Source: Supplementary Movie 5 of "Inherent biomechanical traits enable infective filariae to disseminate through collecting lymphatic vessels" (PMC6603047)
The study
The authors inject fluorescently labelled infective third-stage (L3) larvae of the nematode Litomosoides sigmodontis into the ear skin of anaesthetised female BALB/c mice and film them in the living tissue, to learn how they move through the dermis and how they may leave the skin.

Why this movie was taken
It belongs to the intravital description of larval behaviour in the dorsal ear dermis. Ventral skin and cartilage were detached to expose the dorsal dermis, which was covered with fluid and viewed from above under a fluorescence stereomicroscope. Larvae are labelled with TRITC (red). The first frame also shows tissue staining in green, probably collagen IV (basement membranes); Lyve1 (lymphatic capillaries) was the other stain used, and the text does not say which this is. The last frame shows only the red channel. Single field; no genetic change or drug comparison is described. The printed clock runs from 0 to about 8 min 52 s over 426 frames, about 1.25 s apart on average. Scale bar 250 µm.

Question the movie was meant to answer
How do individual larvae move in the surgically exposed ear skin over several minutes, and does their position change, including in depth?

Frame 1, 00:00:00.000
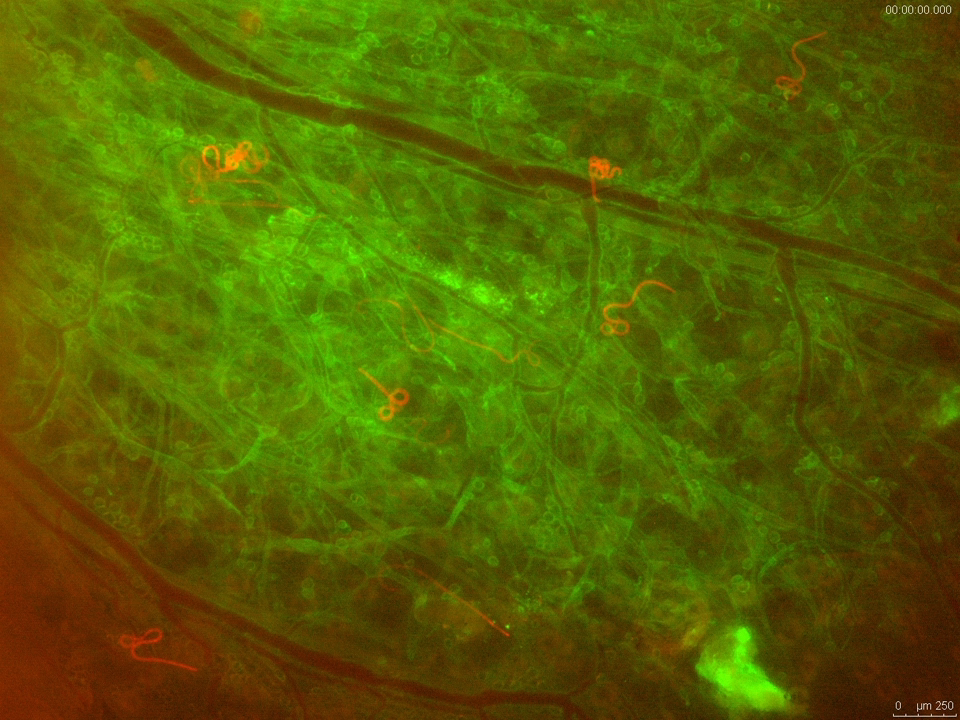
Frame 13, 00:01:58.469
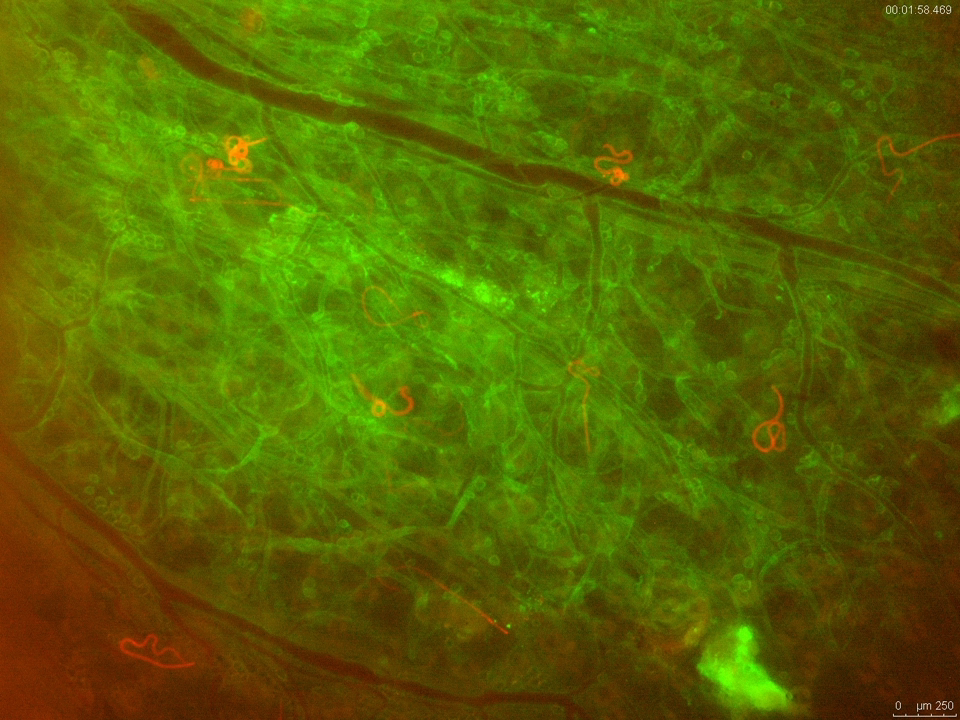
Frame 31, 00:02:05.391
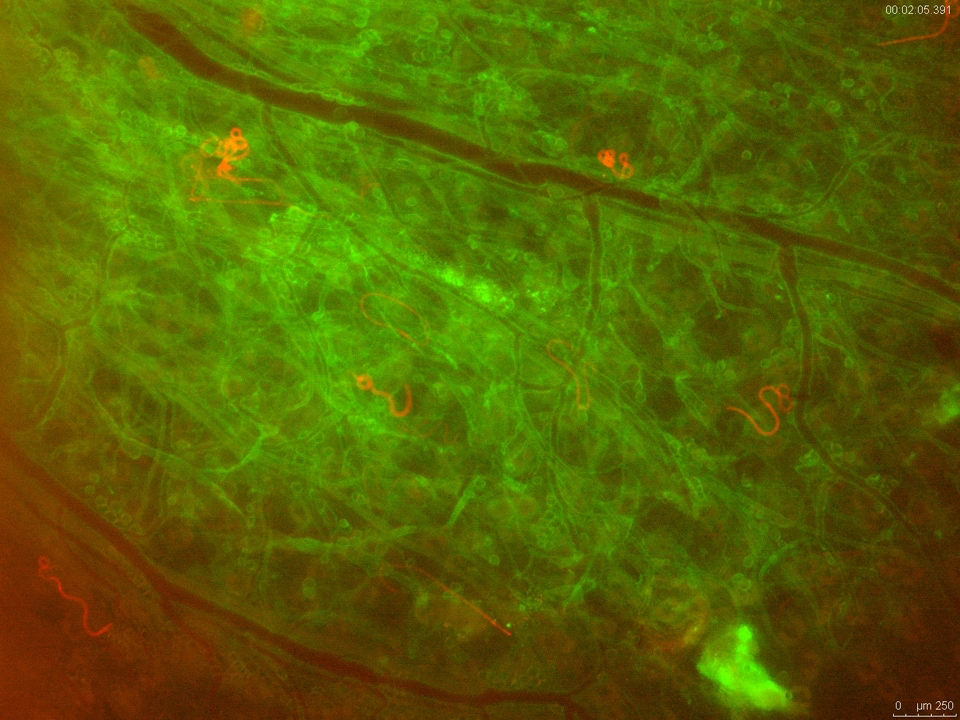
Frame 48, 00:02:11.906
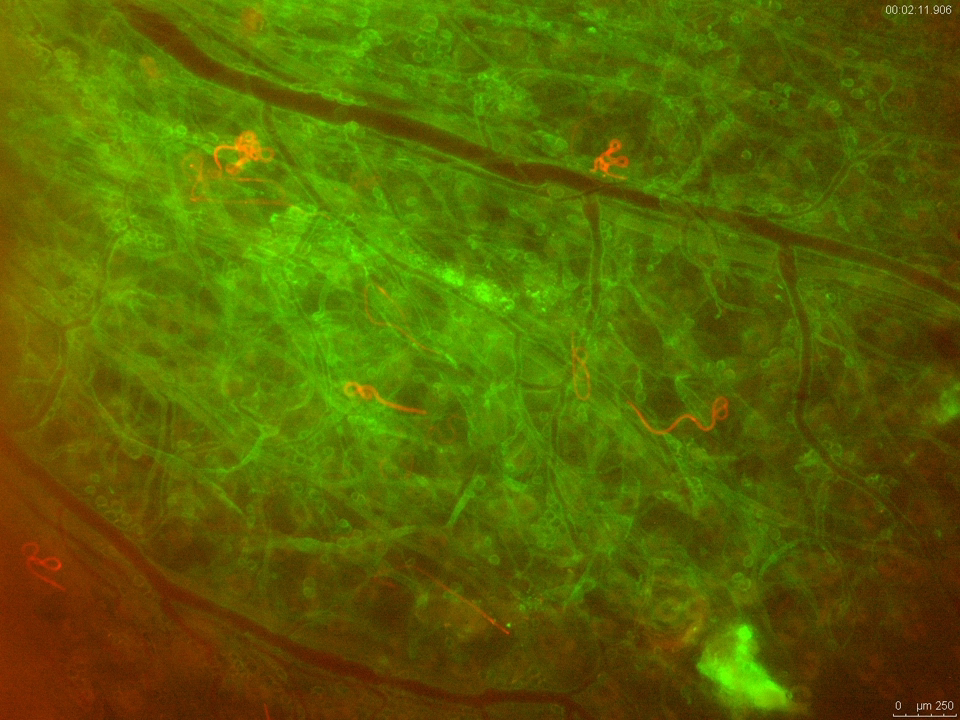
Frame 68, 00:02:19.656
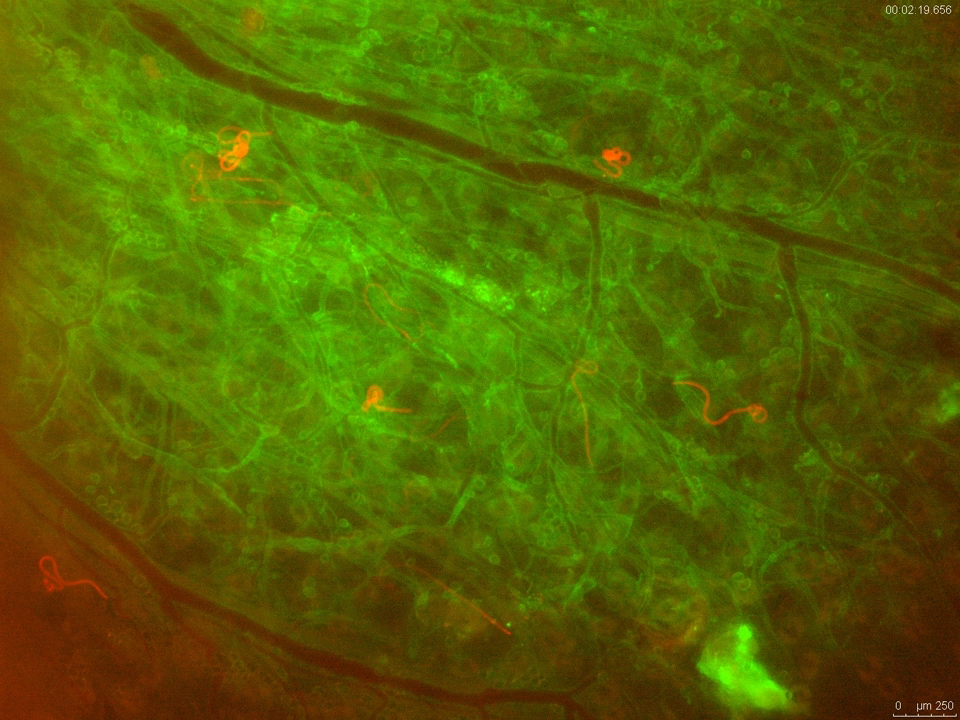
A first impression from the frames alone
A resident larva relocates within seconds of the switch to dense imaging. Seen: this larva stays near its start for about two minutes of sparse frames. It then moves over 0.5 mm in a few seconds around 2:00-2:05, just after close-spaced imaging begins at about 1:58, and keeps about 0.4 mm of that. It stays in the new area to 8:51. Inference: faster exposure may have provoked an escape burst through light, heat or dye phototoxicity. Chance is a strong rival explanation, because this is one larva and earlier bursts could fall between the ten-second frames, although its sampled positions changed little before the burst.

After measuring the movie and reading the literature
Worm's quick slide coincides with an imaging restart
One threadworm larva does glide about half a millimetre in under five seconds just after filming speeds up, but the authors say the larvae here could only slide over the tissue surface, and no controlled test shows that light made this one move.

What cannot be tested comes first: there is one switch of frame rate, no exposure record and no second movie with a usable switch. The cause stays open.

The move itself is real, in 1 of 8 tracked larvae. For the first minute the lower-left larva writhes in place beside the lower vessel. Just after 1:59 it straightens and glides up-left, carrying its body centre about 0.6 mm in under 5 s. It then writhes about 0.42 mm from its start until the film ends. The clock confirms the change from 10 s to 0.385 s frames at 1:58.5, after a shortened 6.7 s gap. Drift is far too small to explain it.

The run-up needs correcting. From about 1:01, under sparse imaging, the larva was already stretching along the same line, its leading end reaching about 0.36 mm towards the new site. It recoiled during the gap, then went all the way. The burst completes a probed path.

Nor is it likely to be a tissue resident. The authors' caption says larvae in this film could only slide over the exposed surface. Two other larvae also made large moves, one before dense frames began and one 24 s after. I therefore favour ordinary intermittent sliding, at about 75%.

Several measurements go against me. Three of 8 larvae made their largest step so far in the gap itself (P = 0.017, chosen after looking), all with a rightward component but with opposed vertical shifts. Tissue shifted by about 6 um and green brightened by 8% there. In the first 10 s of dense imaging 3 of 7 larvae were at their fastest, although none ranked first in the first 3 s and 4 of 7 showed nothing. The single moving surface larva in Movie 4 made no comparable burst.

Touch, live-view light, dense exposure or chance could each explain these. Light is weakened by the long-wavelength channels and ascorbate, and by P. pacificus, which ignored whole-body green and red light, but it is not excluded. Movie 15, which I first counted against light, decides nothing because it has no dim baseline.

The nearest paper is the source itself, which already reports surface sliding and, in dermis, bursts between lags. What remains new is small: the caption's 'every 10 s' is wrong for 165 of 212 intervals, so speeds taken from frame number would mislead, and one larva's burst falls beside the restart.

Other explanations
1) Light-evoked escape or dye phototoxicity, about 10%. For: timing; 26-fold rise in frame rate, so dose per time probably rose if shuttered; 3 of 7 larvae fastest in the first 10 s; unlabelled C. elegans and P. pacificus react to short-wavelength light within seconds. Against: 4 of 7 larvae not; no larva ranks first in the first 3 s; raised displacement in 3 of 8 began before the first dense frame, unless live viewing lit the sample then; Texas Red and Red2 channels with ascorbate, and whole-body green or red light did not evoke avoidance in P. pacificus. Movie 15 is uninformative: movement falls 0.047 to 0.022 in clip 1, which fits slowing or an early peak, and clip 2 has no trend (0.027, up to 0.046, to 0.022).
2) Fluid current or a nudge carrying larvae: counted in the 12% above. For: LL, right and top-right all moved rightward in the gap (+38, +17, +45 px). Against: vertical shifts disagree (+19, +49, -92) and 5 of 8 moved at most 16 px (top-right). The later burst went left.
3) Heat, about 2%: no measurement.
4) Drift, splice or focus artefact, about 1%: excluded for the move itself.
Sampling: short out-and-back bursts could hide between 10 s frames; no lasting relocation of LL is seen in the 12 sparse frames before the switch.

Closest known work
Nearest: PMC6603047 (source, opened): reports that these larvae slide over the surface, and burst-and-lag movement in dermis. New here only: the clock's rate switch, one larva's track across it, and an untested coincidence.
PMC6978462 (opened): same species; labelled larvae move vigorously in vitro; FITC-labelled ones die rapidly in blue light. Differs: death, not an escape burst.
PMC11563456 (opened): P. pacificus and C. elegans avoid short-wavelength light within seconds. Differs: free-living, unlabelled, controlled light.
PMC7755287 (opened): C. elegans LITE-1 light avoidance, tuned by oxidants.
PMC12135013, PMC13419714 (abstracts only): C. elegans noxious light.
Searches 26, 31 and 36 returned no paper on light-evoked bursts in filarial L3.

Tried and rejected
Drift or splice: rejected. Field-wide onset response: not found; 0 of 7 rank first in the first 3 s, but 3 of 7 in the first 10 s, so a response in some larvae is not excluded. Pose change per frame is near saturation (0.7-0.86) in all larvae and had no positive control, so its flatness is weak evidence. Red background drop at 2:38.6: 7 larvae, no consistent speed change; its source is unknown and may not be light on the larvae. Movie 15 as a phototoxicity control: dropped as uninformative. My first version said that movement showed no onset peak and that flow was excluded; a check softened both. A check returned nothing (redone); the Movie 15 part of a check failed (redone).

